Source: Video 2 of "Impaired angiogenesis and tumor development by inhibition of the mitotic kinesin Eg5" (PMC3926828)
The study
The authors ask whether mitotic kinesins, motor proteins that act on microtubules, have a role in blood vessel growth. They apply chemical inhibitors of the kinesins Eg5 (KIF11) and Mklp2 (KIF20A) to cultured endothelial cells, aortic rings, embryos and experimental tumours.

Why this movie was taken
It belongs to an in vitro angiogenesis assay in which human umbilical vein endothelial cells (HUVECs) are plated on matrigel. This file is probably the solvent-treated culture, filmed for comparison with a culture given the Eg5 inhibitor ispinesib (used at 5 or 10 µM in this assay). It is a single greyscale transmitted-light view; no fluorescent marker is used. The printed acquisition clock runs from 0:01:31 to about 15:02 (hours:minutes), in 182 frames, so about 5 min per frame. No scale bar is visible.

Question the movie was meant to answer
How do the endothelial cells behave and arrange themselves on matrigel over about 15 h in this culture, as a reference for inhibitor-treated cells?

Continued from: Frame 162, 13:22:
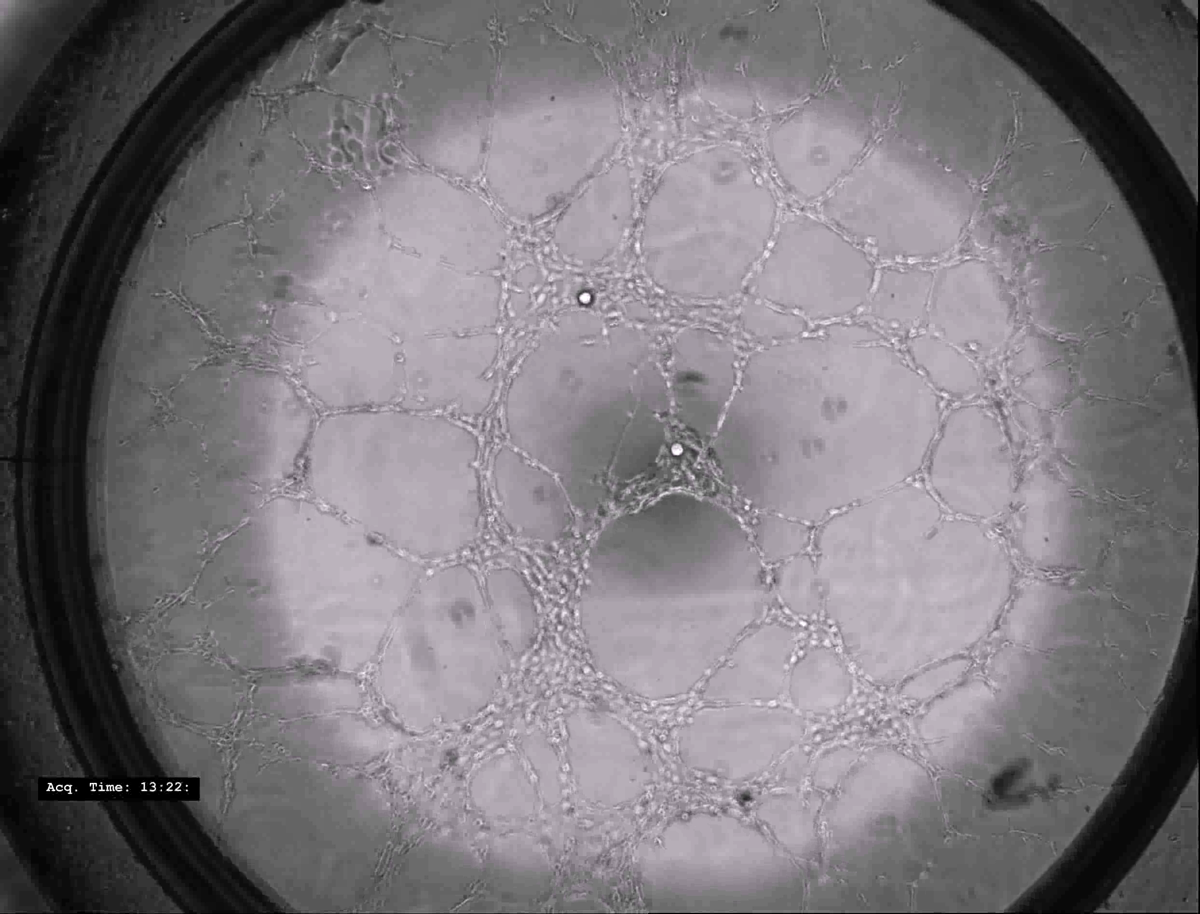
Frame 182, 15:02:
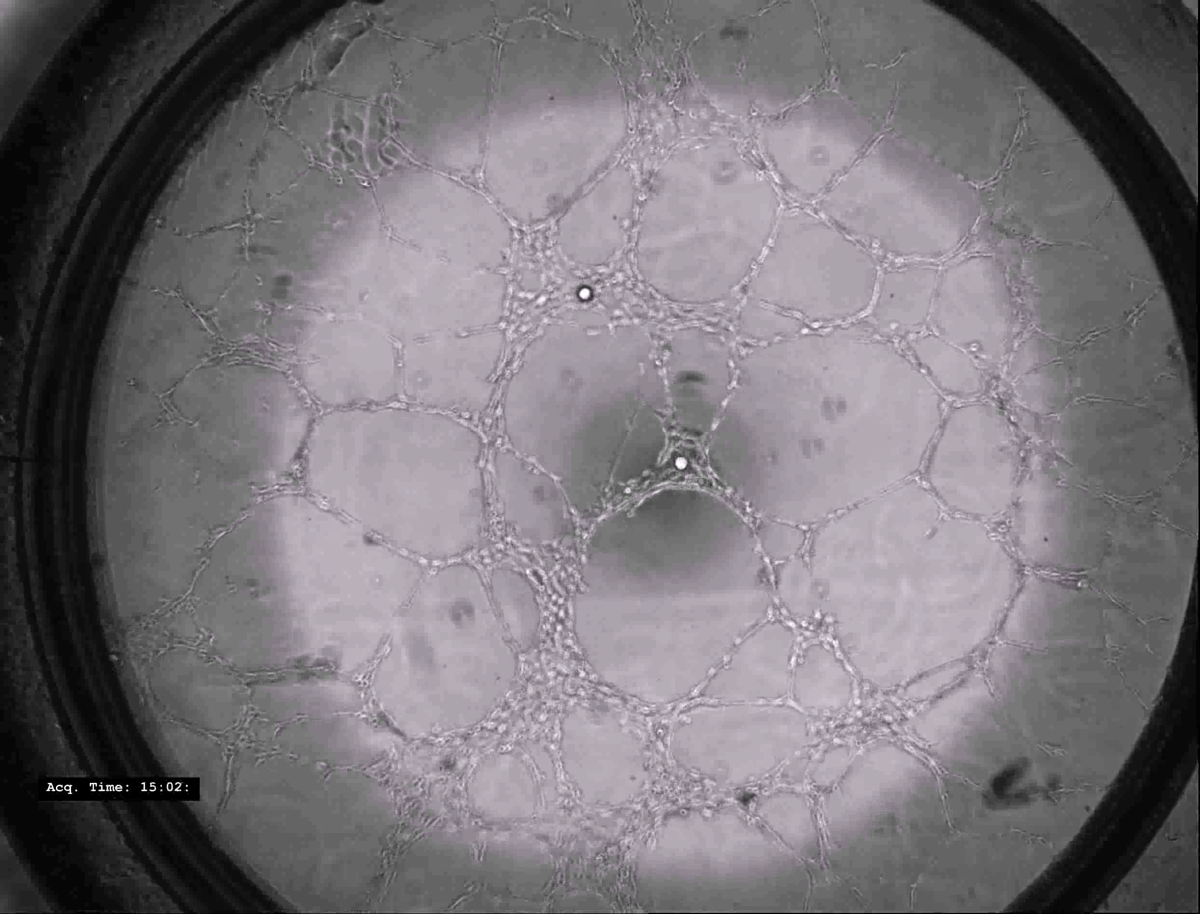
The endothelial cells finish the movie still tensing and locally rewiring a network whose main layout holds. The central cluster shrinks gradually from a crowded, triangular knot into a slimmer junction of drawn-out cords, while the large opening beside it keeps a smooth rim and widens a little further. Cells are probably being pulled outward along those cords by actomyosin tension or migrating into them; loss of some cells could also slim the knot.

The ring by the star-shaped node changes from rounded to nearly triangular as its sides straighten and some thin. The two cords beside the adjacent slit continue to approach each other, so closure goes on, although the slit is still open at the end. The thin side-branch link persists, and on the far side of the centre scattered cells line up into a strand reaching a neighbouring cord. Few links are lost here; most of the change is shortening and straightening of existing cords.

As a reference, this culture sustains cord formation and remodelling for 15 h; the movie alone cannot show whether Eg5 or division is needed.

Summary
HUVECs grip the matrigel, pull on it and each other, and pass tension along cords through their junctions; this mechanism is inferred here, but in other work myosin inhibitors slow the widening of cell-free patches on matrigel (PMC6834294). At 0:01 the cells were already partly spread, in thin chains bordering cell-free patches. By about 1:50 much of this first web had come apart into shorter, separate cells, with a few links surviving. By 3:47 neighbours were aligning into curved borders, and by 5:42 several mid-zone patches were nearly enclosed while thin links elsewhere frayed. From about 5:42 to 9:32 the network coarsened: weaker strands broke, patches merged, and cells gathered into thick cords and a star-shaped node. The area occupied by cells, steady at roughly 69% of the analysed region until then, fell to about 60% by 9:32 and 53% at the end. By 11:27 the main layout was established; cords then straightened and slimmed, openings kept widening, and the central cluster shrank to a narrow junction by 15:02. The cells organised mainly by redistributing, probably through contraction, shape change and migration, although unseen divisions and cell loss cannot be excluded.

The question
The movie answers the descriptive question clearly for this well. Cells turn scattered chains into a connected network of multicellular cords (0:01 against 7:37), then simplify and tighten it while keeping its main layout (11:27 against 15:02). A companion well, whose clock runs a constant 59 s earlier and so probably belongs to the same run, shows the contrast: its cells are round, in beads and small clumps, from the first frame and never form cords. That supports this well being the solvent control, though neither file is labelled. Since most companion cells are already round at clock zero, arrest in mitosis alone would not easily explain them; poor spreading, poor adhesion or toxicity are alternatives. In lymphatic endothelial cells ispinesib slows migration at 50 nM and is toxic to spheroids at 200 nM (PMC12893108), so micromolar doses need a toxicity check. One well per condition cannot show whether Eg5 acts directly, whether division contributes, or whether the cords contain lumens, and the periphery is poorly visible.

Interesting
First, cells across the well, not only in the centre, loosened their early web before regrouping (0:01 to about 3:47). They may be testing weak contacts, or responding to a temperature or medium change. The loosening is fairly certain, its cause is not. Replicates equilibrated before filming, with labelled VE-cadherin, would help.

Second, the opening below the central cluster grew about fourfold in area from 3:47 to 15:02 and had not stopped, while its rim became smooth and arched and free cords elsewhere straightened. Continued, slowing growth fits creep of cells and gel under lasting contraction. The curved rim may be pulled sideways by adhesion to the gel, and free cords mainly along their length. I am confident of the growth and shapes, not the forces. Laser cutting, embedded beads and blebbistatin could test this.

Third, crowded zones patterned later, and some bands stayed many cells wide to the end. Denser seeding slows patch growth in other matrigel cultures (PMC6834294), though gel thickness could do the same here. I am moderately sure of the delay. Varying seeding density and gel depth separately, with tracked nuclei, would separate them.

